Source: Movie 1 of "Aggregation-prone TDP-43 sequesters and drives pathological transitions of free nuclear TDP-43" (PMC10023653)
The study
The authors use CRISPR/Cas9 to add fluorescent tags to the C-terminus of endogenous TDP-43, an RNA-binding protein, in human HEK293T cells, and study its location, assembly and mobility in live cells.

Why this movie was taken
It is part of validating the tagged lines, without stress treatment. It shows fluorescence recovery after photobleaching (FRAP) of diffuse nuclear TDP-43. Top left: endogenous TDP-43-mAvicFP1 (a green fluorescent protein). Top right: endogenous TDP-43-mCherry. Bottom left: over-expressed wild-type TDP-43, labelled mAvicFP1 in the frames but GFP in the paper. Bottom right: over-expressed TDP-43-mCherry. Colours are a "fire" intensity scale, not the emission colour; brightness was rescaled between conditions, so panels should not be compared for absolute level. The circle marks the bleached region (about 2.5 µm). Three images were taken before a bleach of about 3 s. Confocal, 37 °C; each panel has its own clock in seconds. Scale bars 5 µm.

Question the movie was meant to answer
After bleaching, does fluorescence return in the circled region, how fast and how far, and does this differ between endogenous and over-expressed protein?

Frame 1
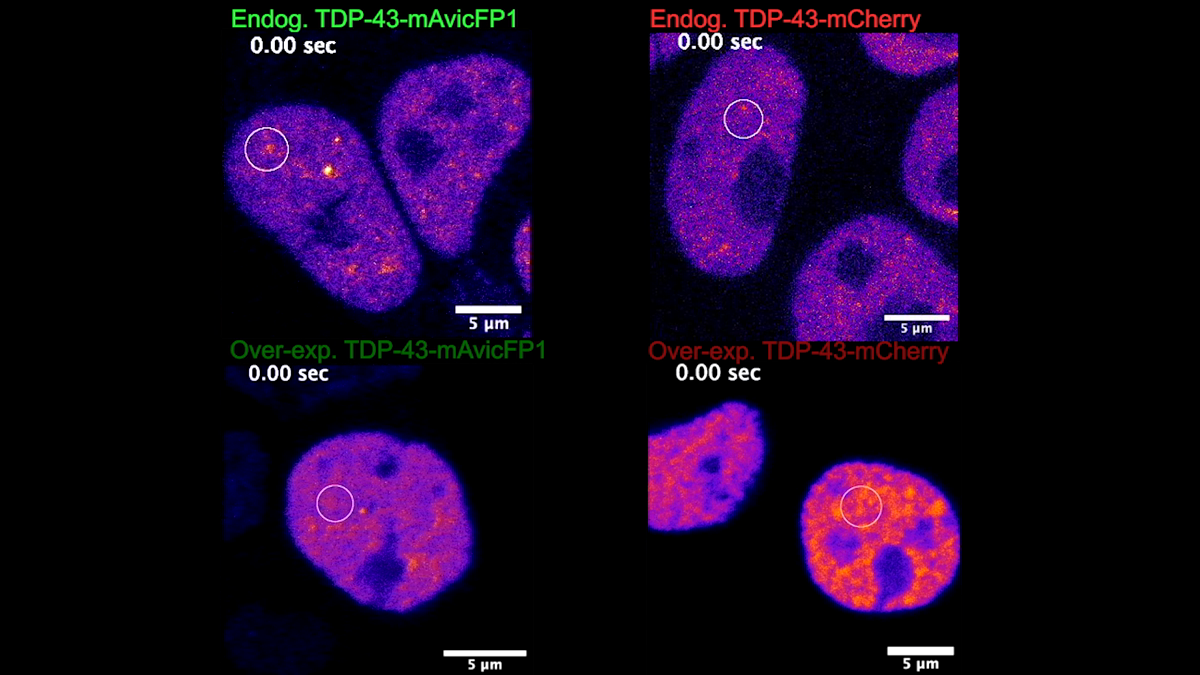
TDP-43 is an RNA-binding protein that shuttles between nucleus and cytoplasm but at steady state is held mainly in the nucleus, where it binds GU-rich RNA through two RRM domains and helps control splicing. Other work shows that its N-terminal domain self-associates and its disordered C-terminal region drives condensation, so each molecule probably alternates between diffusing and briefly binding RNA or other TDP-43 molecules.

Here, before bleaching, all four examples keep TDP-43 in the nucleoplasm: signal fills the nuclei, the surrounding cytoplasm is near background, and dark holes mark what are almost certainly nucleoli, from which TDP-43 is largely excluded. Both endogenous tagged proteins therefore localise as expected for native TDP-43. The endogenous mAvicFP1 nucleus also concentrates the protein in a few small bright foci, perhaps RNA-rich nuclear bodies, one faint focus lying inside the circle. The over-expressed mCherry nucleus shows a coarser, mottled distribution, and neighbouring cells differ in level, as expected of transfection.

Bleaching will irreversibly darken the fluorophores in the circle without removing the protein. Any return of signal must then come mainly from unbleached TDP-43 moving in: its speed will reflect diffusion slowed by binding, and its extent the mobile fraction, though bleaching also depletes the nuclear pool.

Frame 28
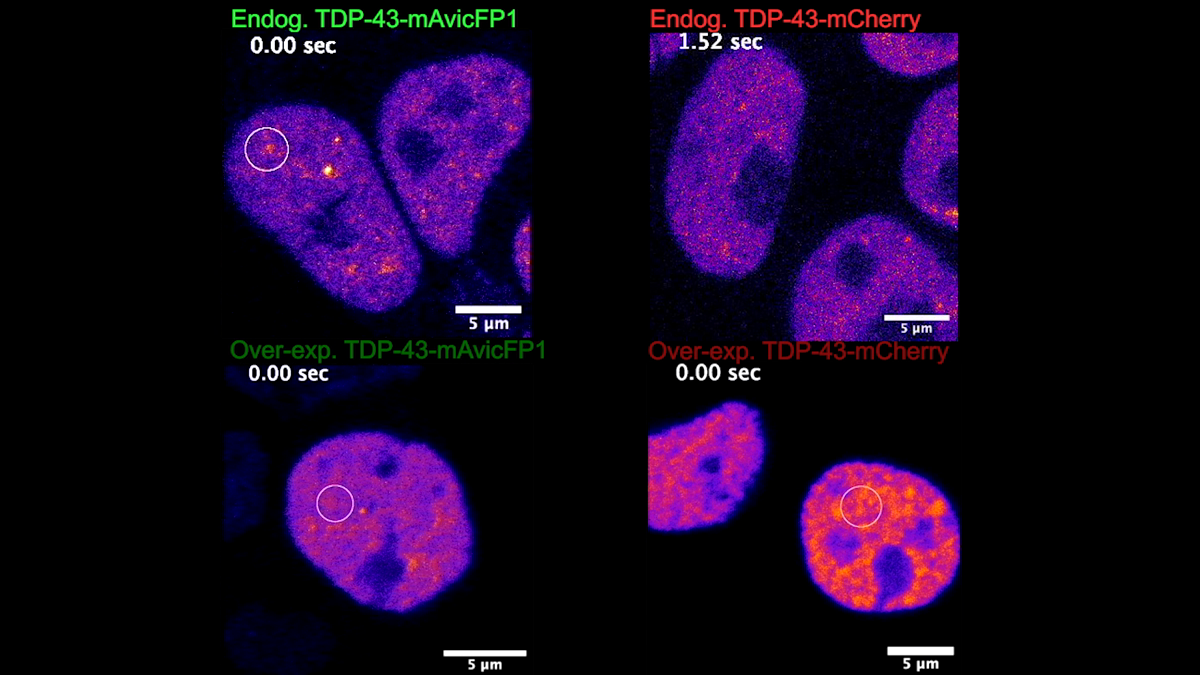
Endogenous TDP-43-mCherry is still in its unbleached steady state. Its clock has moved to 1.52 s, and the nucleus shows no darkened spot where the circle was drawn, so this is probably the second of the three pre-bleach images. Between the two images, TDP-43 keeps filling the nucleoplasm and stays low in the large nucleolus, and a slightly enriched patch near the far end of the nucleus persists. That steady pattern does not mean the molecules are still: a constant distribution can hide rapid exchange, which only bleaching will reveal. Much of the fine grain does change, but at this low endogenous level photon noise could account for it, so it cannot be read as molecular movement.

The other three panels still hold their first image at 0.00 s, so they say nothing yet about stability or mobility, and endogenous and over-expressed protein cannot yet be compared.

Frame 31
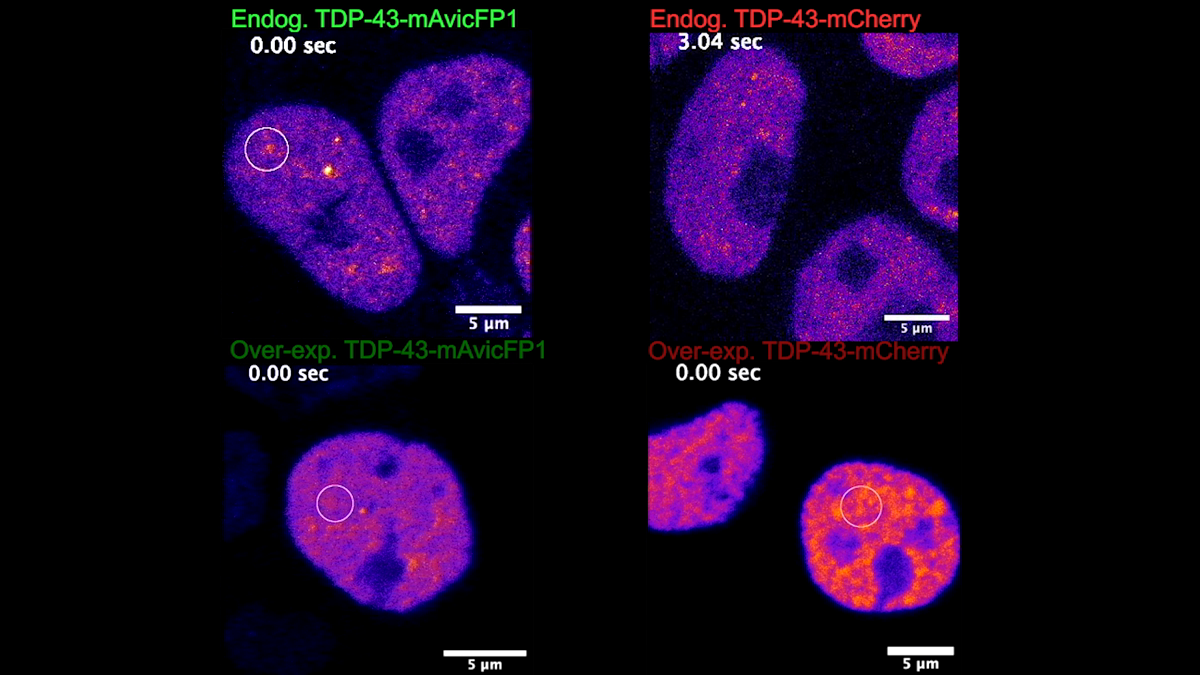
Endogenous TDP-43-mCherry is still at steady state at 3.04 s, with no bleached spot in the nucleus, so this is probably the last of its three pre-bleach images. The protein continues to fill the nucleoplasm and stay low in the nucleolus.

Amid the changing grain, a few weak enrichments keep their positions from 1.52 s, including a small cluster beside the nucleolus and the patch near the far end of the nucleus. Because they recur in place, they are probably real sites where TDP-43 is modestly concentrated, perhaps on local RNA or in nuclear bodies, rather than noise alone. A site can persist while its molecules turn over within seconds, so this does not show that TDP-43 is immobile there.

The other three panels remain on their first image, so neither recovery nor the effect of over-expression can be judged yet.

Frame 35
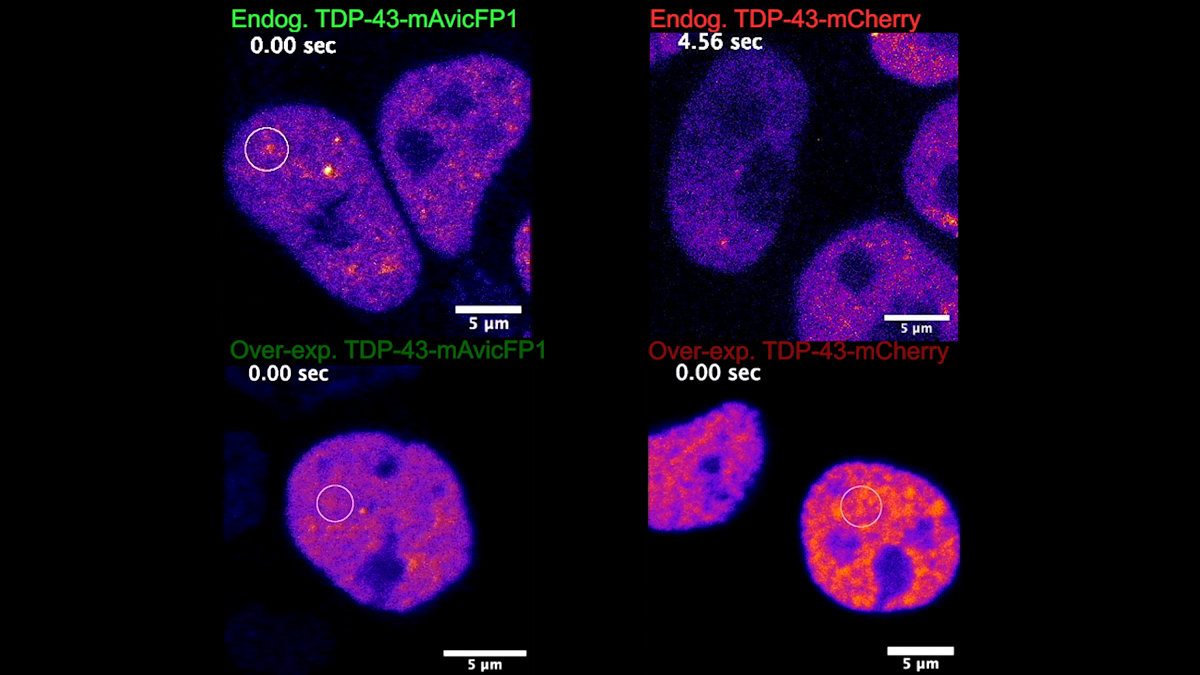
Bleaching has now hit endogenous TDP-43-mCherry, and the loss spreads far beyond a 2.5 µm spot. At 4.56 s the whole target nucleus is dimmer, darkest in a blurred zone near the bleached end and grading toward the far end, while neighbouring nuclei keep their signal. That contrast argues against a focus or laser change affecting the whole field. The likely cause is fast exchange: during the roughly 3 s bleach, darkened molecules left the spot and fresh ones entered and were bleached in turn. Some bleaching by light outside the circle may add to this.

The patch at the far end and a spot beside the nucleolus still stand out. TDP-43 there may exchange more slowly than the diffuse pool, or, at the far end, simply lie farther from the bleach.

With the nuclear pool this depleted, signal cannot fully return even if every molecule is mobile. Recovery itself is not yet visible, and the other three panels remain unbleached.

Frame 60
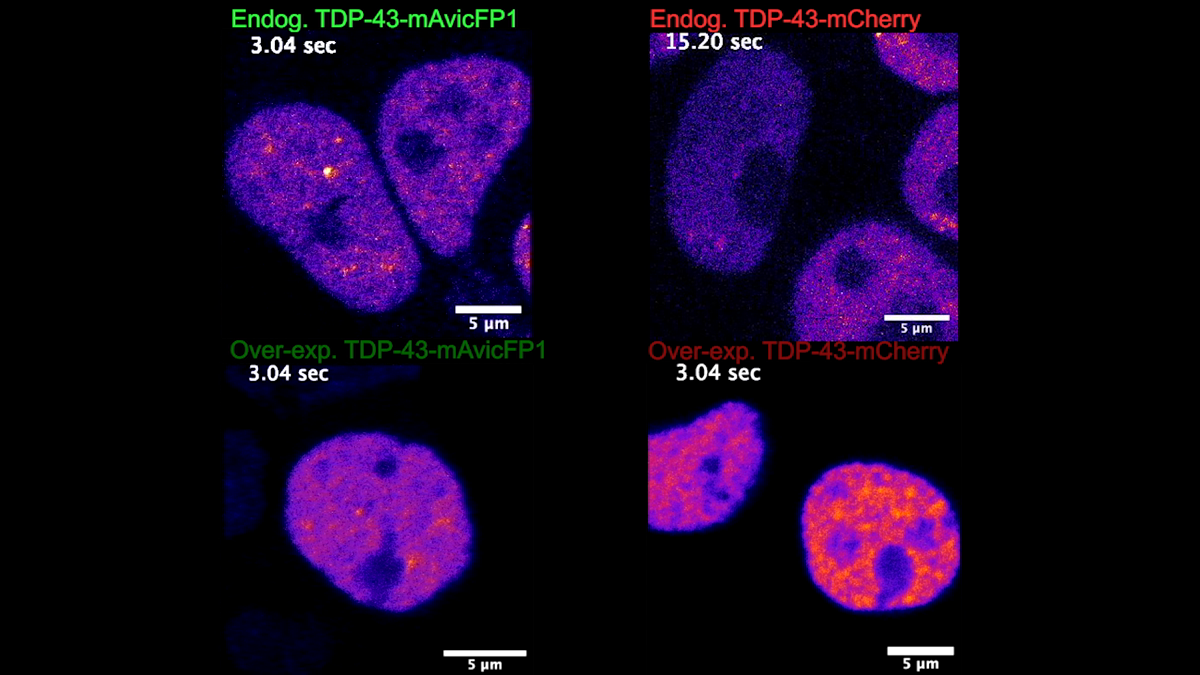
Endogenous TDP-43-mCherry is redistributing through its nucleus, so unbleached and darkened molecules are mixing. Between 4.56 and 15.20 s the circle climbs from about a fifth to two-fifths of its pre-bleach level, while the far end falls from about 70% to 60%. Neighbouring nuclei also lose about 7% to imaging light, which accounts for much of that fall, but the opposite change at the dark end fits exchange within one shared pool along a nucleus more than 15 µm long. Most of the diffuse protein is therefore mobile, with any RNA binding probably brief. Mixing is not finished: relative to the pattern before bleaching, the circle is still about a third dimmer than the far end.

The nucleus as a whole stays dimmer than its neighbours, so import and new synthesis add little on this timescale. The shortfall mainly reflects pool depletion, not necessarily an immobile fraction. The far-end patch fades but remains visible, which fits a persistent site whose molecules turn over, although imaging light also dims it.

The other three nuclei have reached 3.04 s unbleached, probably their last pre-bleach image. The main mAvicFP1 foci and the over-expressed mCherry mottling hold their pattern.

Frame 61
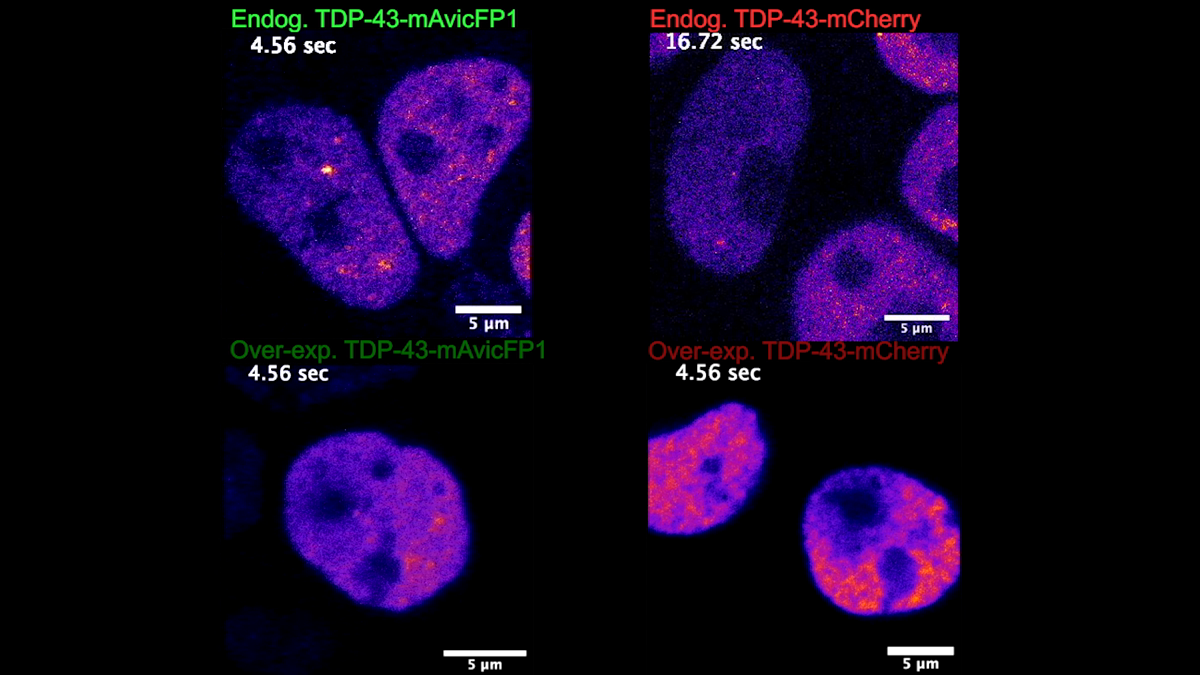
Bleaching has now hit the other three nuclei, and in each TDP-43 is already exchanging across the edge of the spot. A dark core, at roughly 10-25% of its starting level, is set in a wider dim zone that grades toward the far side, while neighbouring nuclei stay bright. As before, this halo probably reflects darkened molecules leaving and fresh ones being bleached during the roughly 3 s pulse, so over-expressed protein is also mobile.

Endogenous mCherry had a core just as dark in its first post-bleach image; what differs is the far side, which had lost about 30% there but only about 5-12% in these three nuclei. Slower exchange, a larger pool, a different bleach dose or more stray bleaching light in the mCherry nucleus could explain this. Because endogenous mAvicFP1 also keeps a bright far side, over-expression alone cannot.

In the endogenous mAvicFP1 nucleus, the focus inside the circle is lost. A small focus outside it, next to the brightest one, dims but remains, and the brightest focus, about 5 µm from the spot, persists as nearby nucleoplasm dims, perhaps exchanging more slowly. Endogenous mCherry at 16.72 s still keeps a shallow gradient within its depleted pool. Recovery in the other three is still to come.

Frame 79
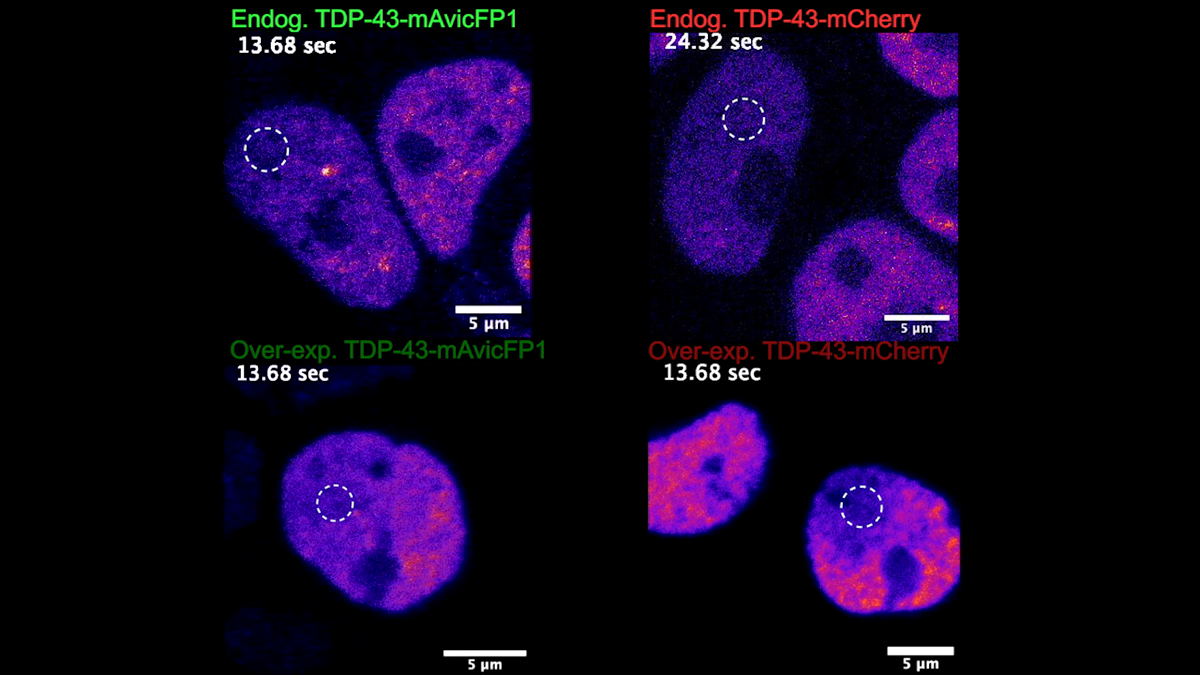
TDP-43 is now refilling the bleached spots, and in all three recently bleached nuclei the unbleached side supplies it. Between 4.56 and 13.68 s the dark cores fade into the surrounding dim nucleoplasm, each circle rising from well under half of its immediate surroundings to within about 10-20% of them, with little difference between endogenous and over-expressed protein. A small dark area left beside the over-expressed mCherry circle is probably a nucleolus, now distinguishable from the bleached nucleoplasm.

Mixing across the whole nucleus lags behind this local refilling, because travel time rises roughly with distance squared and binding slows it. Single-molecule tracking elsewhere found an average nuclear TDP-43 diffusion coefficient near 4 µm²/s, slower than in cytoplasm, which its authors took to indicate frequent binding or confinement (PMC9485239). Relative to the starting pattern, nucleoplasm around the spot is about 20% below the far side in endogenous mAvicFP1, as it was in endogenous mCherry after a similar time, but about 35-45% below in the over-expressed nuclei. Stronger self-association at high concentration could slow exchange, but bleach dose and nuclear geometry also differ, so single nuclei cannot settle this.

In endogenous mAvicFP1 the small focus next to the brightest one fades faster than the nucleoplasm around it, which may mean that its molecules exchange with the depleted pool. The brightest focus flickers too much between images to show exchange. Endogenous mCherry, at 24.32 s, is dim and closer to even.

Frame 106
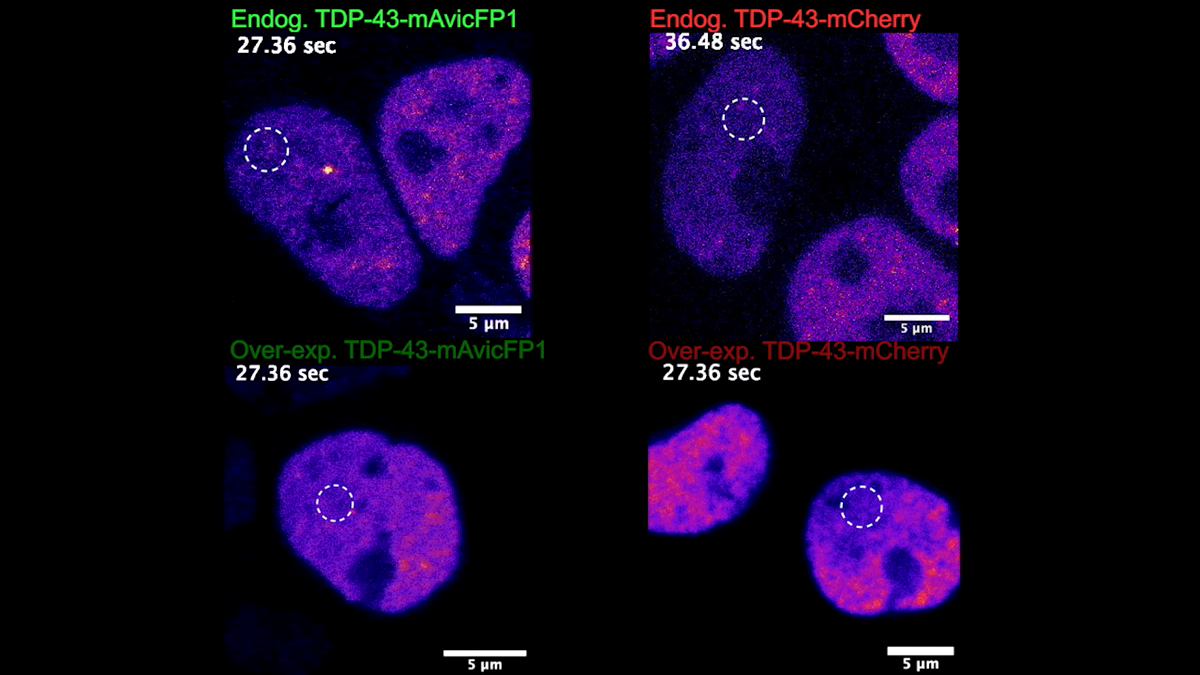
TDP-43 keeps moving from the unbleached side of each nucleus into the depleted side, and mixing across the whole nucleus now dominates because local refilling is almost complete. By 27.36 s all three circles lie within about 5% of the nucleoplasm around them. In the over-expressed nuclei the evening-out comes mainly from the far side, which dims by about 5% in mAvicFP1 and 10% in mCherry, while the bleached side holds its level. Unbleached neighbours lose about 5% to imaging light over the same time, so a bleached side that merely holds steady is probably still gaining molecules. The dark area beside the over-expressed mCherry circle stays, supporting the nucleolus reading. Both over-expressed nuclei keep a clear gradient at 27.36 s, 30-40% between the two sides, although they are smaller than the endogenous ones. Endogenous mAvicFP1 is closer to even, though dimmer than its neighbour, so its shortfall again looks mostly like a depleted pool.

The brightest endogenous mAvicFP1 focus stands out strongly. Its persistence suggests a stable site, but not whether its molecules are fixed.

Endogenous mCherry is nearly even and dim at 36.48 s: with mixing almost complete, import or synthesis restores little signal.

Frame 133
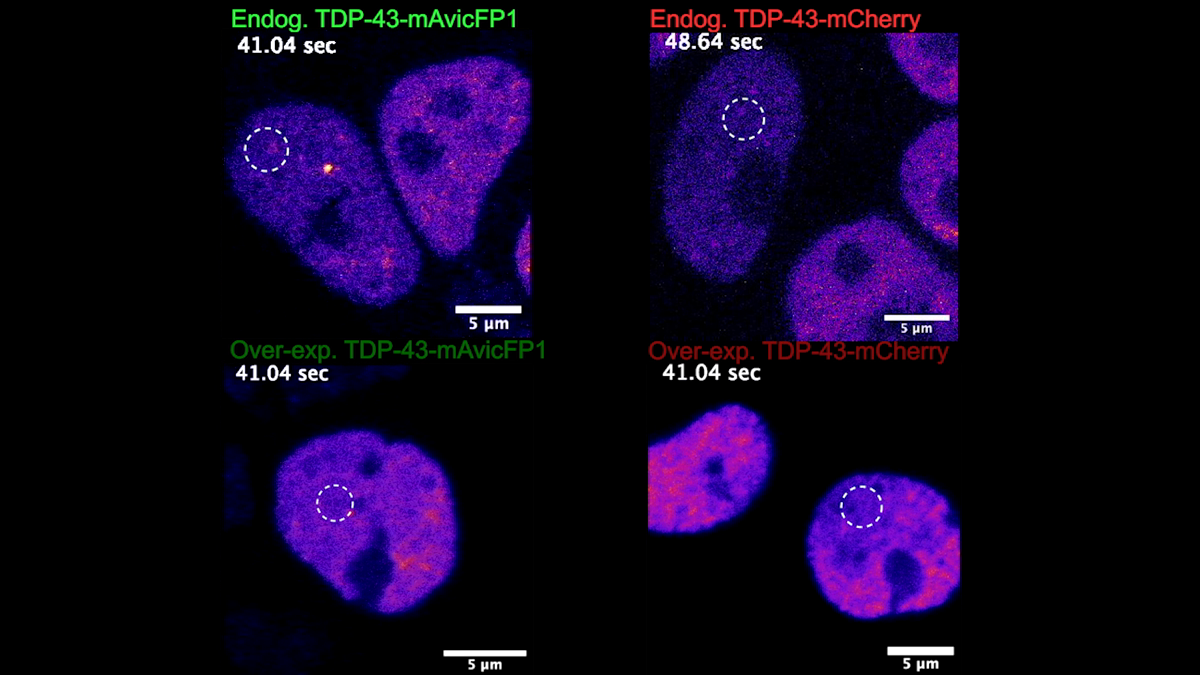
TDP-43 is in the slow tail of redistribution: as each gradient flattens, net flow across the nucleus shrinks even though individual molecules probably move as fast as before. In both over-expressed nuclei the far side goes on dimming while the bleached side stays level, and by 41.04 s the bleached side is still about 25-30% below the far side, relative to the starting pattern. The over-expressed mCherry circle now matches its surroundings, so what remains is a difference between the two halves of the nucleus rather than an unfilled spot. That argues against most of the missing signal being a fixed fraction, though a smaller immobile or slowly released fraction remains possible.

The unbleached over-expressed mCherry neighbour has lost about a tenth of its signal to imaging light, so some of the far-side dimming is not redistribution. It largely keeps its coarse mottling and dark holes, so mobile TDP-43 is probably distributed over a more stable landscape of chromatin, RNA and nucleoli.

Both endogenous nuclei are nearly even and show no clear further gain, remaining dimmer than their neighbours, so they appear to have reached a plateau set largely by pool depletion. The bleached mAvicFP1 site, about half again as bright as its surroundings beforehand because it held a focus, is now only about 10% brighter. TDP-43 at that focus has probably returned less completely than the diffuse protein, unless the focus has moved in depth.

